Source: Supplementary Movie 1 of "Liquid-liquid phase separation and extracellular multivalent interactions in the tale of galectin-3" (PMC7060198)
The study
Galectin-3 is a sugar-binding protein with an unstructured N-terminal domain (NTD) and a folded carbohydrate-recognition domain. The authors work with purified protein in solution, without cells, and use microscopy, turbidity measurements and NMR to ask how the NTD lets galectin-3 molecules associate with each other.

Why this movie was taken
It is part of the basic description of how the NTD alone behaves in solution. The sample is 1 mM wild-type NTD with 150 mM NaCl, on a thermostatic microscope stage. The related figure gives the temperature sequence as 35 °C, then 15 °C, then back to 35 °C; the temperature is not printed in the first and last frames. Single greyscale transmitted-light panel, 40× long-working-distance objective, no fluorescent marker. The black side bands are only video padding. Frame interval, total duration and scale are not stated for the movie, and some frames are repeats.

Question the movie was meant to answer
Does the appearance of the NTD solution depend on temperature, and if so, how?

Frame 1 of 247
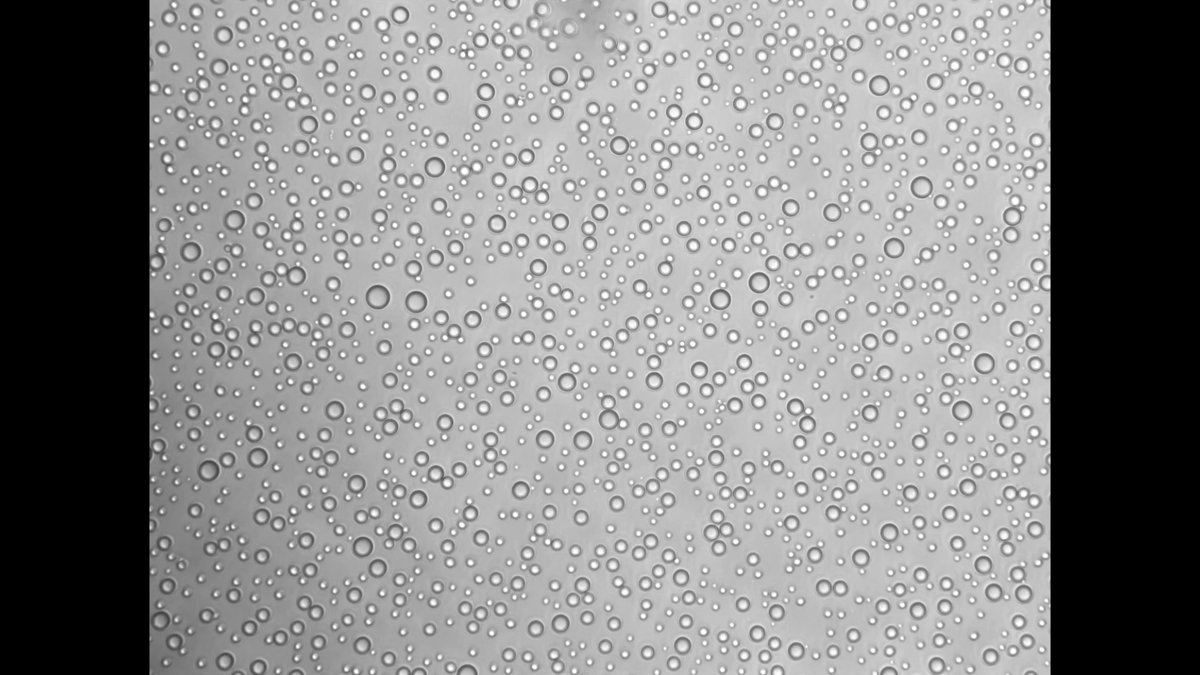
The system is a single purified protein segment, the galectin-3 NTD, in salt water, with no cells, sugar ligands or carbohydrate-recognition domain. The chain is disordered and, from other work, rich in proline and glycine [PMC11207097] with aromatic residues spread along it [PMC11538691]. Many weak, transient contacts between such chains can make a solution split into a protein-dense liquid and a dilute one. In full-length galectin-3, NTD self-association is thought to help cross-link the glycans held by the folded domains.

The NTD solution now appears to be in two phases, presumably at 35 °C, the first step of the sequence. More than a thousand smooth, round droplets of mixed size are scattered through a clear medium, visible because their refractive index differs from their surroundings. Roundness points to liquid shaped by surface tension, whereas solid aggregates would usually look irregular. Some droplets touch yet keep separate outlines; they may lie at different depths or fuse slowly, so one frame cannot prove fluidity.

Cooling to 15 °C and rewarming tests what holds the droplets together. If warmth favours association, as when hydrophobic contacts release ordered water, they should dissolve on cooling and return. If cooling strengthens the contacts, they should persist or grow. Irreversible aggregates or contaminating bubbles should not dissolve and re-form with temperature.

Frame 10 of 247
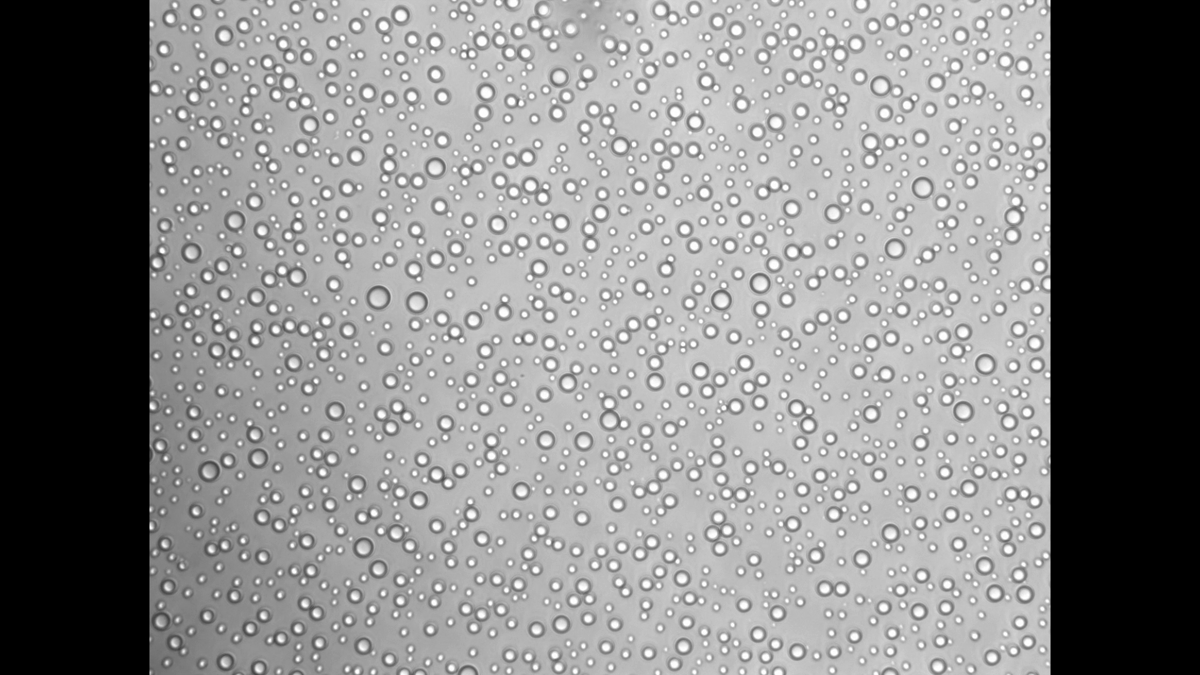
The NTD droplets neither dissolve, grow nor merge over this interval, so the dense and dilute phases appear to stay in balance, with no visible response to any cooling yet. The same droplets can be matched one to one. Small ones persist beside large ones, so any coarsening, by fusion or by protein moving from small droplets to large ones, is too slow to see here. The slightly thicker rims and brighter centres fit a small focus shift better than uptake of protein, since droplet spacing and numbers hold.

Neighbours keep their arrangement, with no obvious independent wandering even among the smallest droplets. They have probably settled onto the chamber surface, as protein-dense droplets often do, which would limit encounters and help explain why touching pairs stay separate. Slow internal flow remains possible, and with no frame interval given, the stillness alone cannot tell a liquid from a gel.

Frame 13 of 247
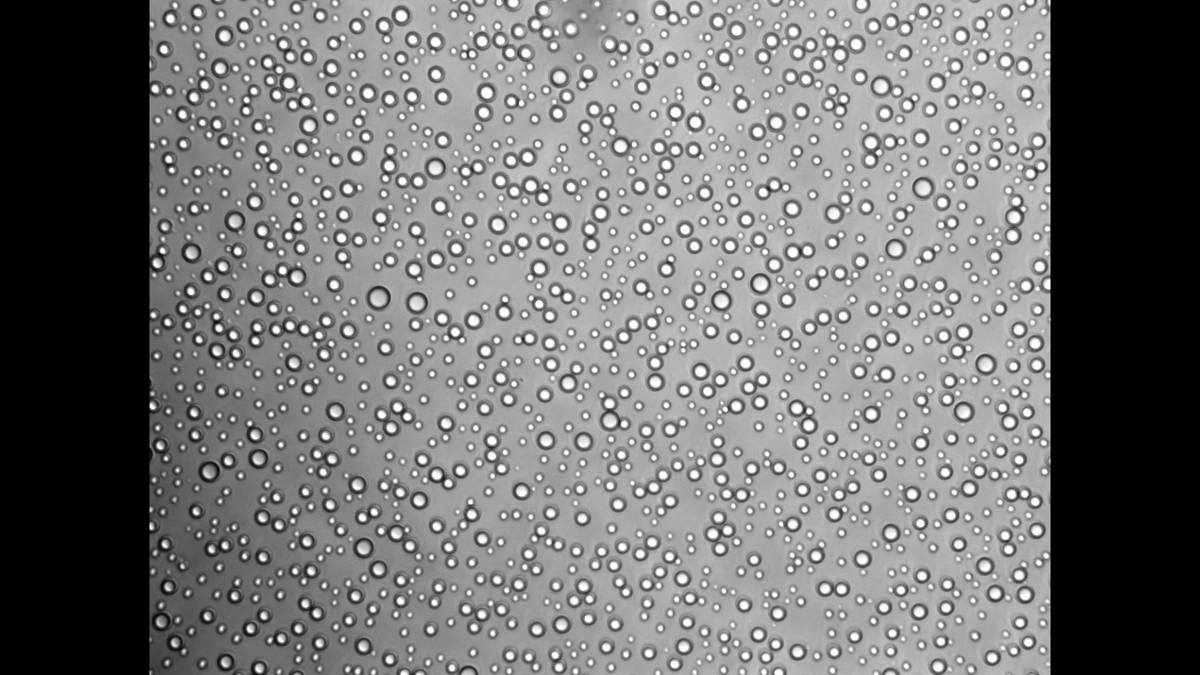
The NTD still sits in the same dense and dilute phases, and the droplets have not visibly dissolved, grown, moved or fused. The smallest ones are the most telling: with so much surface for their volume, they should vanish first if the surrounding solution fell below saturation, yet they remain beside the same larger neighbours. The dilute phase therefore probably still holds about as much NTD as it can in balance with the droplets, and any cooling has not yet weakened the contacts between chains enough to tip that balance.

The darker rims could in principle mean denser protein inside, which would bend light more strongly. However, the protein-poor medium darkens as well, unevenly across the field, while droplet sizes hold, so a change in illumination or focus is the likelier cause. Touching droplets keep separate outlines, which still leaves their fluidity untested.

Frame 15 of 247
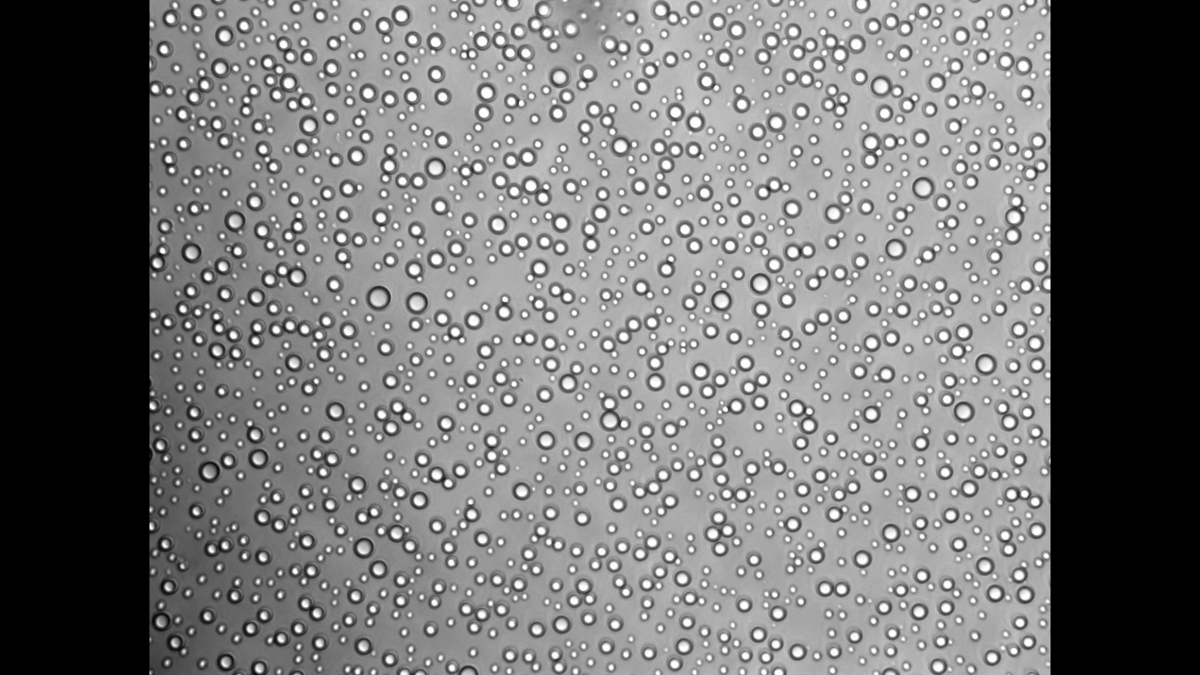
The NTD solution cannot be seen to change here, because this is the same exposure held on screen: apart from compression noise the image is identical. Each droplet keeping its place, size and outline is therefore no new evidence that the dense and dilute phases are in balance.

The repeat is a useful caution about the chemistry. A run of still frames does not mean that chains have stopped leaving or joining the droplets, and rates should be judged only between new exposures. Even in a fresh exposure, a steady droplet need not be static inside, because single chains could be exchanging across its surface in equal numbers both ways, which transmitted light cannot show.

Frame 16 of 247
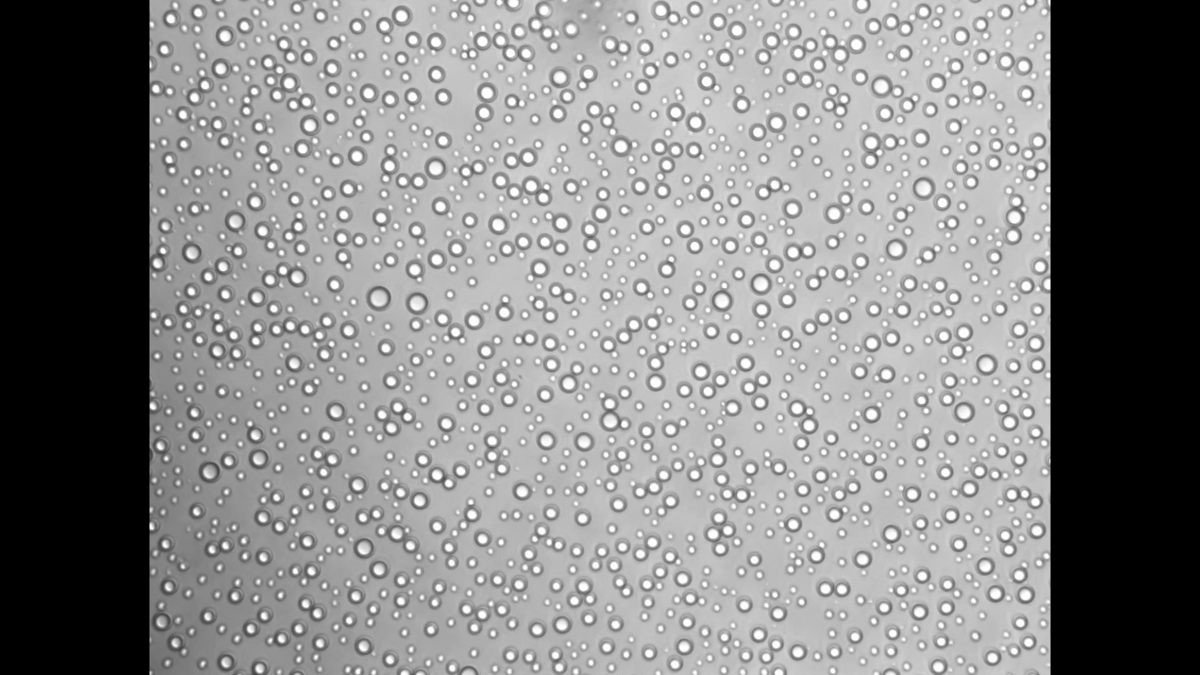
The NTD droplets have not clearly begun to dissolve, and the dense and dilute phases still coexist. The droplets keep their positions and outer sizes, and touching neighbours remain separate. Most of the smallest droplets are still there, although a few of the tiniest look fainter.

The rims are now paler, as expected if the dense phase were losing protein or taking up water and so bending light less. However, the dilute medium brightens along with the rims, most where it had been darkest. That largely reverses the earlier darkening and supports the view that it came from illumination or focus rather than denser protein. A first weakening of the contacts between chains remains possible, but shrinkage, with the smallest droplets disappearing first, would be firmer evidence.

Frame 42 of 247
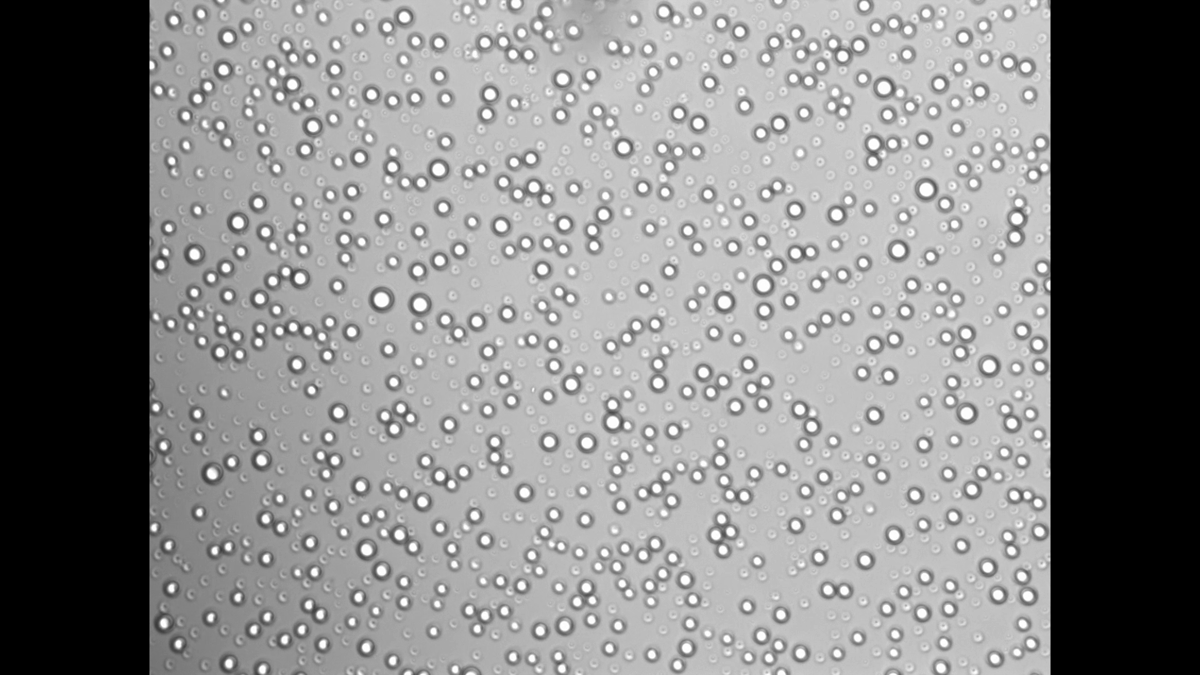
The NTD may have begun to lose dense phase, with the smallest droplets affected first, but a change of focus probably explains much of what appears. The smallest droplets fade steadily until many are faint rings, then somewhat larger ones follow, while the biggest keep strong rims. That order is what chains escaping into a dilute phase below saturation would give, since small droplets hold the least protein for their surface. If cooling is the cause, the contacts between chains are weaker in the cold. The fainter tiny droplets noted earlier may have been its start.

The rings, however, stay at the droplets' sites and are wider than the small droplets they replace, as a defocused droplet looks; a dissolving one should narrow. The rims of the large droplets thicken over the same exposures and the whole pattern shifts slightly, which fits thermal drift of the stage and focus. The large droplets show no clear shrinkage, nor the growth expected had they absorbed the small droplets' protein. Loss of droplets that stays visible in sharp focus would settle it.

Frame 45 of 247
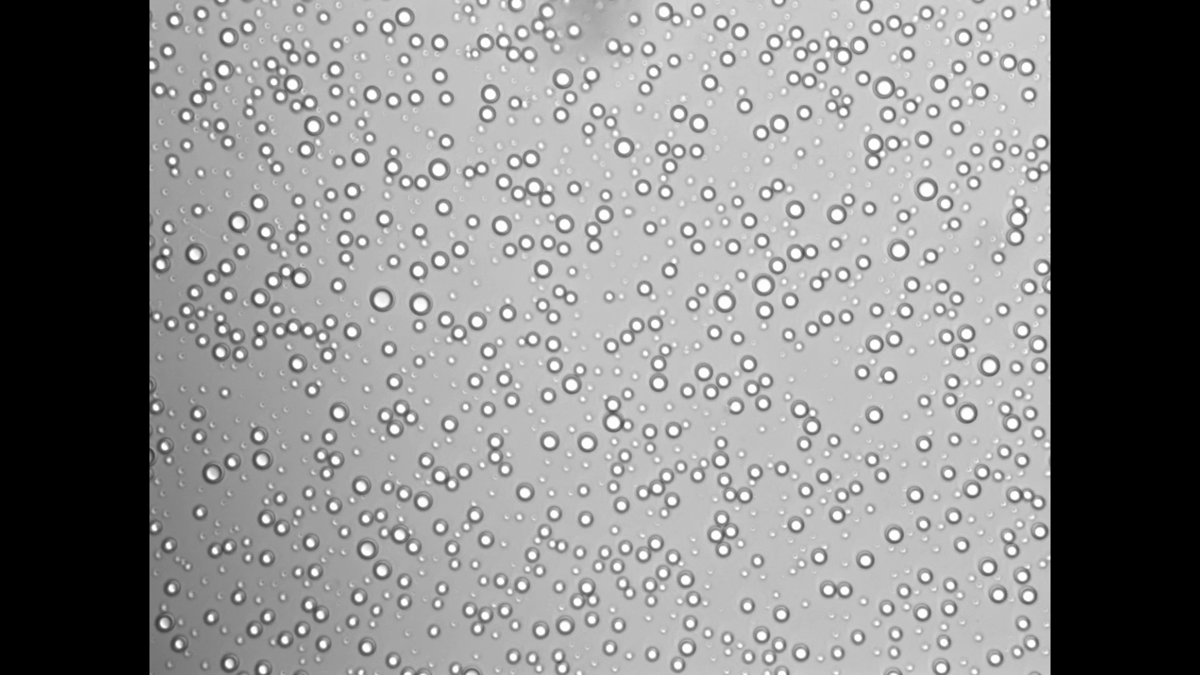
The dense NTD phase is still present even in the smallest droplets, so less of it has been lost than the faint rings suggested. At the same sites, most of those rings are now compact bright points, while the rims of the larger droplets sharpen all at once, within a single exposure. A focus correction explains this better than protein returning to the droplets, and the wide rings were therefore probably defocused images of small droplets.

Dissolution remains plausible. Many of the small droplets are weak points without the dark rim of their larger neighbours, and a few are barely visible, as expected if chains are leaving them for an undersaturated dilute phase. However, small size alone could also make them look this way. The larger droplets keep their positions and approximate sizes, and touching pairs do not fuse. The shrinkage should now be judged from here, in this sharper focus.

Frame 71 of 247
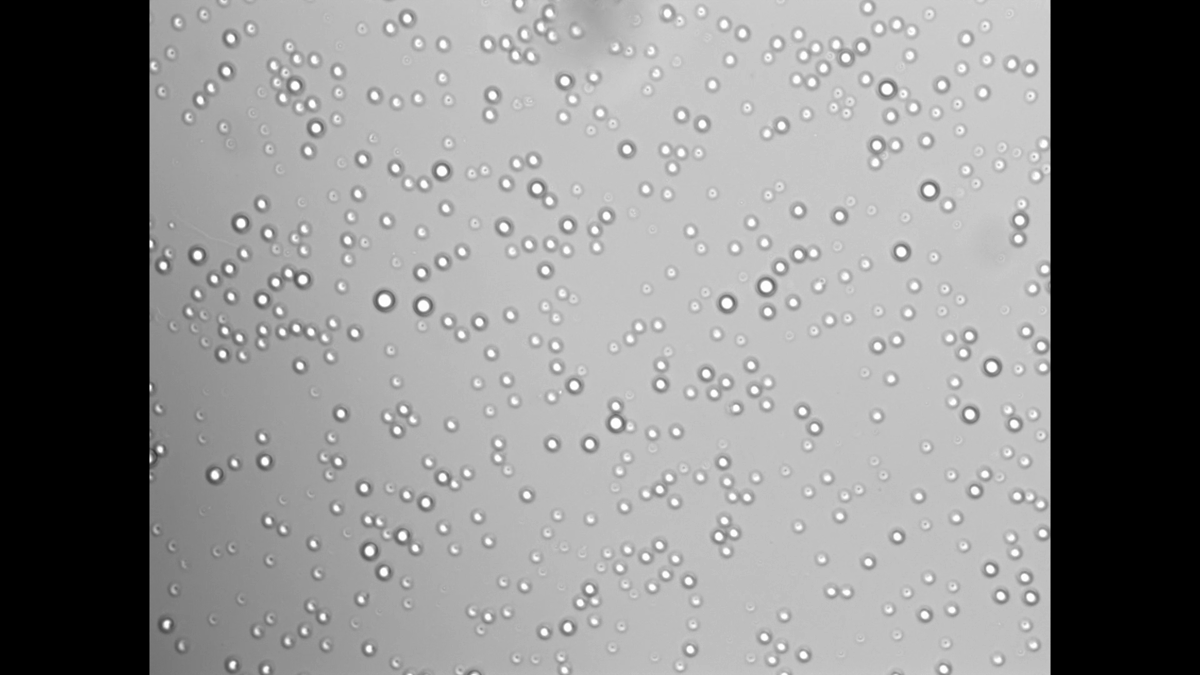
The NTD is now leaving its dense phase and going back into solution. The smallest droplets fade first and leave clear medium at their sites, then intermediate ones shrink to pale points. The largest persist with strong rims and lose little width. Focus softens again, but blur alone would not remove droplets in size order while their larger neighbours stay well defined.

The survivors do not grow and droplets do not fuse, so coarsening cannot explain the loss. The dilute phase has probably become undersaturated throughout the field, and chains are escaping faster than they rejoin. Smaller droplets go first because they hold less protein for their surface.

If this is the 15 °C step, cooling weakens the net attraction between chains, as expected when warmth favours hydrophobic association. The gradual loss from droplets that hold their positions argues against irreversible aggregates. Paler droplets may also be taking up water, though defocus could mimic that.

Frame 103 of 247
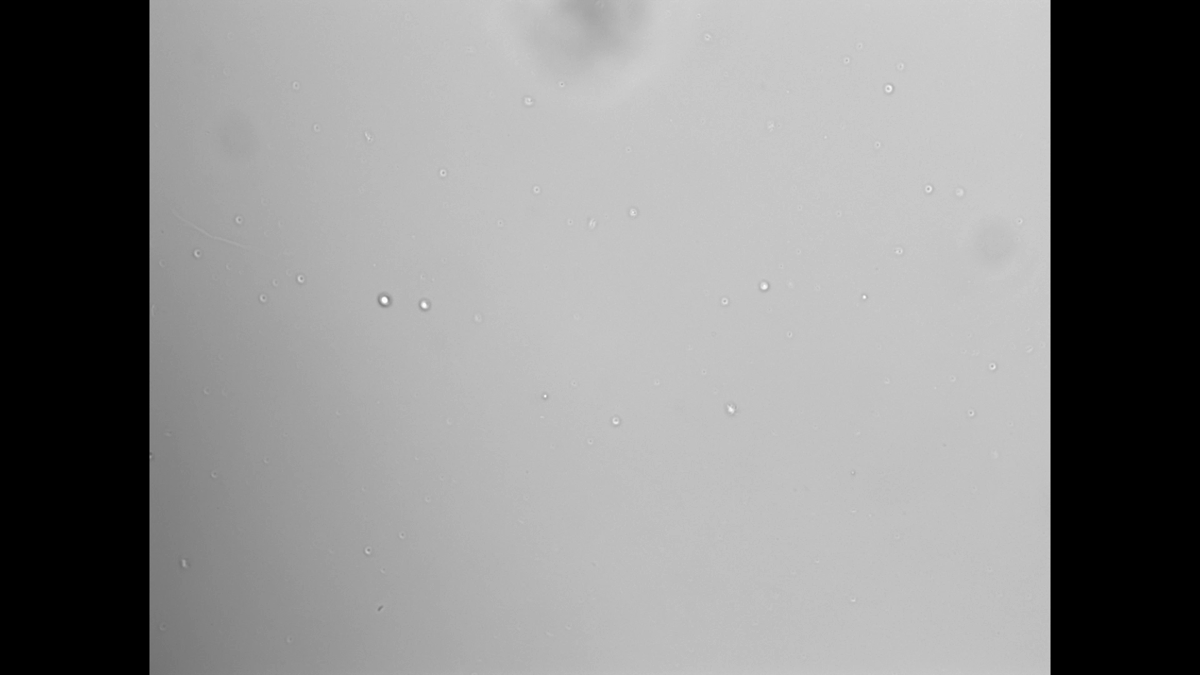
The NTD has almost completely returned to a single dissolved phase. Chains now leave even the largest droplets, which earlier lost little width: these shrink in place, stay round, and become small points or vanish. The two big neighbours that began largest are among the last with clear rims. Loss still runs from small to large across the whole field, without fusion or growth of survivors, as expected if the surrounding solution is undersaturated everywhere and each droplet lasts according to its protein store. Fixed marks on the chamber are still sharp, so defocus cannot explain the disappearance.

This settles the earlier doubt about dissolution. The contacts between chains must be weak and reversible, which rules out mostly irreversible aggregates. If this is the 15 °C step, warmth favours NTD association, probably through hydrophobic contacts. A few irregular specks outlast nearby droplets and may be debris or insoluble protein. Re-formation on rewarming remains to be shown.

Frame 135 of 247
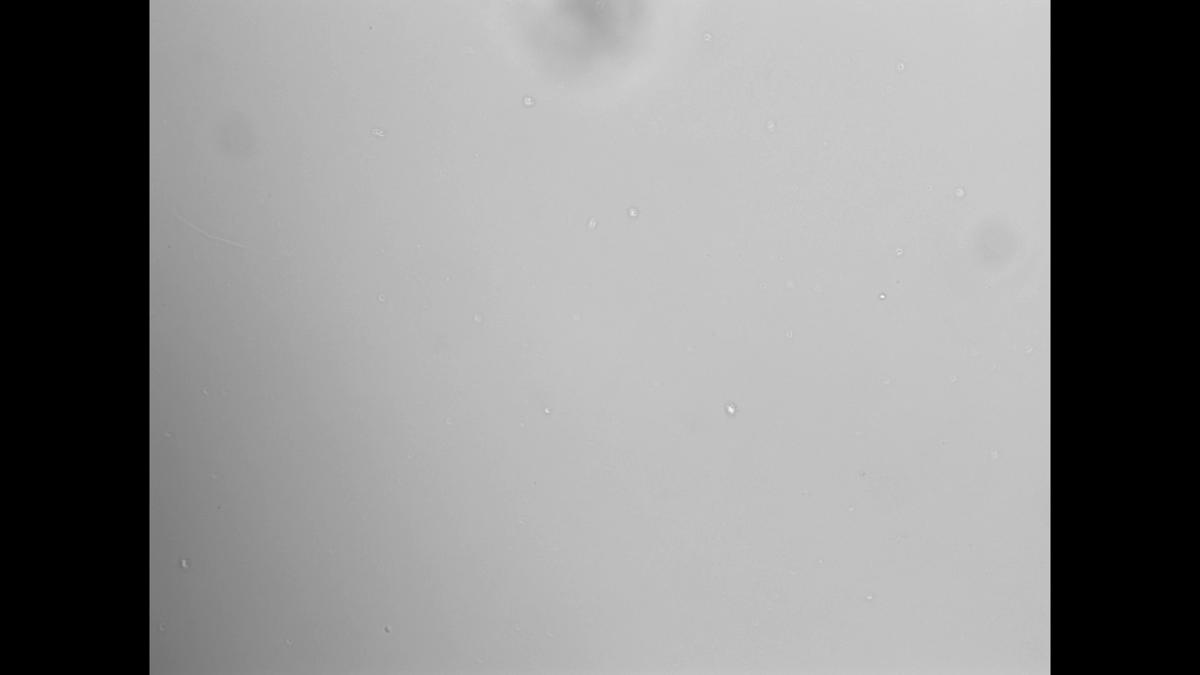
The NTD has now finished dissolving, leaving essentially one liquid phase. The two large neighbours lose their strong rims early in the interval, then dwindle in place to barely visible traces, and the other remaining round droplets fade too. Little changes afterward, so the system has probably settled at its cold state. If this is the 15 °C step, the concentration needed for phase separation has risen above the 1 mM present, whereas in the first frames it was below that.

What remains looks unlike dense liquid. Irregular specks hold their place and contrast as the droplets vanish, supporting debris or insoluble protein. The faint traces at the large droplets' sites may be protein stuck to the chamber. A few tiny particles change position while the fixed specks stay put, so the medium is fluid, and the droplets' earlier stillness fits settling on the surface better than a gelled solution. No droplets have re-formed yet.

